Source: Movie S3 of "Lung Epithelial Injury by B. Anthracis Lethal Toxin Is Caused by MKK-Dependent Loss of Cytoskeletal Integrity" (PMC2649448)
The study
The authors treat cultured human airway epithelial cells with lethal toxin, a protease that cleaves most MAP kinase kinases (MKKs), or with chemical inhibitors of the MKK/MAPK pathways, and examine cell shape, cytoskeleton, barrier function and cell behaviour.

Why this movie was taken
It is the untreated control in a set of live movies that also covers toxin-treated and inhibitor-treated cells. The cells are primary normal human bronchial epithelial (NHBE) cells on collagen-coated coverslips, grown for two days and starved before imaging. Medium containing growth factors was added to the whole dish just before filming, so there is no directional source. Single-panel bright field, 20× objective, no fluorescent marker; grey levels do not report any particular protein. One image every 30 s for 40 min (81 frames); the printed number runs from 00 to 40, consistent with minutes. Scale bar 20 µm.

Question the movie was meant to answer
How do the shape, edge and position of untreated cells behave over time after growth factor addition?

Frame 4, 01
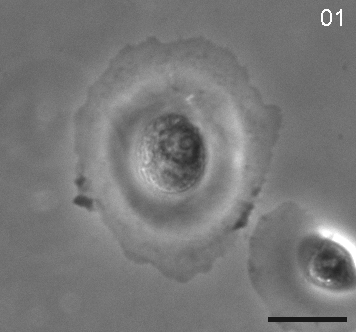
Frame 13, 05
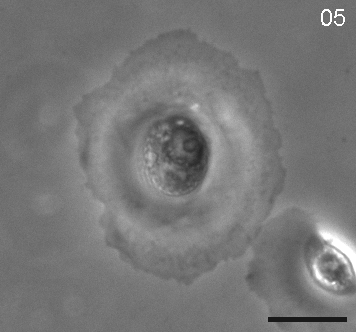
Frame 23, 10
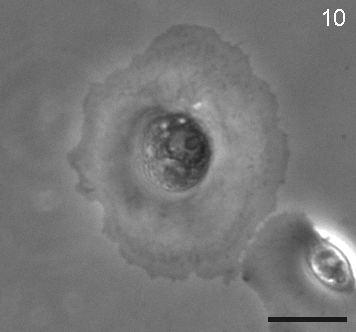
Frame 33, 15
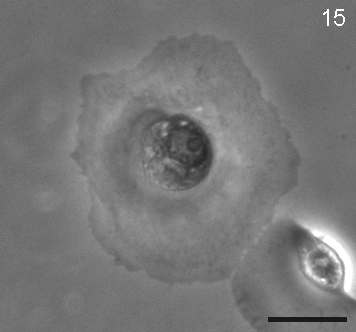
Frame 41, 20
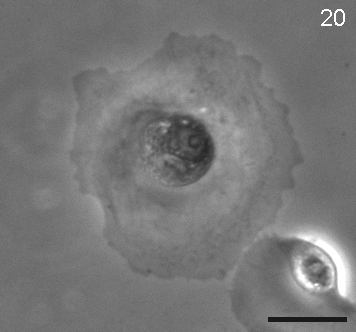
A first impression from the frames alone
Smooth lobes seem to start repeatedly high on one flank and travel down toward the contact. Seen: a lobe moves down this flank in frames 3-7. Similar rounded or stepped lobes appear high on the flank, or lower down soon after, around frames 17-19, 26-33, 35-37, 46-49 and 55-58, and sharp steps are present in frames 69-81. By eye the starts are roughly 5-7 min apart, but the sheets are sparsely sampled. Established: lateral actin waves occur in other spreading cells. Inference: one region may act as a slow pacemaker whose waves run away from the future rear and toward the contact, so directional wave traffic may precede polarity. The notes call only two of these events waves.

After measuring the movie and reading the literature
Edge waves reverse direction; no one-way pacemaker
Bulges do travel along the edge of this one untreated lung cell, but on the flank in question two of the four clearly directed ones ran toward the neighbouring cell and two ran away from it, so they are not a one-way stream from a fixed pacemaker.

The tests that would explain these waves could not be run: there is no actin or Rac marker, no faster sampling and no matched single and paired cells. Toxin-treated S4 was viewed but not traced. What follows is about movement only, in one cell.

After growth factor is added, this bronchial cell spreads as a disc, then loses its upper edge and becomes a crescent. The first reader proposed that lobes start high on the neighbour's flank and run down to the contact, as if from a slow pacemaker.

Travelling lobes are real. Stage motion was removed using two specks that moved together and the edge was traced every 30 s. Of seven fitted lobes, four have a clear direction: two run down (frames 1-11 and 51-58) and two run up, away from the contact (16-24 and 29-39). Registered frames show the upper front climbing in frames 32-37. The first reader listed parts of both upward lobes as examples of downward traffic.

Over the whole movie there is no bias (+0.16, P=0.54), while a synthetic downward wave scores +0.99. Fixed windows and an intensity-only measure repeat the reversals. The P values for single windows are uncorrected and post hoc. Starts span about 70 degrees.

Some measurements favour the first reader. The three unclear lobes also have downward signs, so five of seven run down by sign, and windows starting at frames 41-57 are all positive. The two upper bands share an autocorrelation peak at 5-5.5 min, although lower bands peak near 3-4 min. A downward preference late in the movie remains possible, but before the rear opened traffic was mostly upward.

In both other movies traced, S9 and S11, direction differs by place and time; these traces are weaker. Passages of the source paper describe leading edges and movement, not wave direction, and Figs 4 and 5 show single frames. Bulges travelling along the edge in different directions are established, as reviewed in PMC3914813, and keratocytes show travelling protrusion at 100-400 s periods (PMC3086868). What is left as new is the cell type and the order of reversals in one cell.

That order suggests rearward waves before the rear opens, then reversal. Only the right flank reversed at that time; the left stayed rearward until about frame 61, S11's traced left sector did not reverse and S9's upper sector changed in the opposite sense. I rate that rule at 6%. Testing it needs many isolated cells and a direction index aligned to rear opening.

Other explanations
1) Fixed pacemaker sending waves toward the contact and away from the future rear (as proposed): about 3%. For: 2 of 4 directed lobes, 5 of 7 by sign, the 5-5.5 min peak in upper bands. Against: whole-movie index +0.16, P=0.54; 2 of 4 directed lobes and windows 15-41 run the wrong way; scattered starts; other intervals lower down. Also, before the rear opens the traffic is mostly upward, so downward traffic does not precede polarity.
2) Stage drift or tracing artefact: about 3%. Against: two-speck registration, lobes visible in registered frames, intensity-only measure agrees in sign. Drift does distort raw by-eye reading.
3) Polarity state sets direction (toward the future rear, then reversed): about 6% as a real rule; a special form of the best explanation. For: frames about 13-40, right index negative and left positive. Against: left stays positive (+0.28 to +0.76) in windows starting at 37-57, so it does not reverse with the right; it turns negative only at 61. Left significance only in 27-41 and, reversed, 63-81; the left lobe's slope interval includes zero. S11's left sector has no reversal and S9's upper sector goes the opposite way, away from then toward the rear.
4) Contact triggers or reflects waves: about 5%. For: the frame 29-39 wave emerges beside the contact. Against: a left-flank lobe at the same time; isolated S9 also has travelling lobes. The test, paired against single cells, could not be run.

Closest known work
Nearest opened: PMC3914813 (passages), a modelling paper whose introduction reviews lateral waves around the circumference of many spreading cells (citing Doebereiner 2006) and random bulges that split and travel along the edge in different directions (citing Machacek and Danuser, "V-state"). Same: bidirectional travelling bulges. Differs: not NHBE cells. The two cited originals were not opened. What is left as new: only the cell type and the order of the reversals in one cell.
PMC3086868 (passages): keratocytes at high adhesion show travelling protrusion waves, leading edge oscillating with 100-400 s periods. Same: travelling protrusion, similar time scale. Differs: already-polarised crawling cells on tuned adhesion.
PMC3305346 (passages): Dictyostelium shape waves run front to back on alternating sides. Differs: fast amoeboid, already polarised.
PMC7380942 (abstract only): propagating Rho/Rac waves coordinating front and rear; a lead, not tested here.

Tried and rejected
A first contour trace fell onto the nucleus and was replaced. The rear sector after about frame 56 and the contact sector (about +25 to +75 deg) trace badly and were not used for direction. A first S9 trace failed on the bright halo; the retrace covers frames 1-40 and was checked by overlay in frame 15 only. S9 specks were lost after frame 42. S11 was registered on one bead, which may move, so only local direction was used. The bottom of the cell showed no bias (-0.04, P=0.94), nor did the whole left flank (+0.33, P=0.24). Not run: kymographs of S1, S4 and the seven unopened movies; marker and single-versus-paired tests.

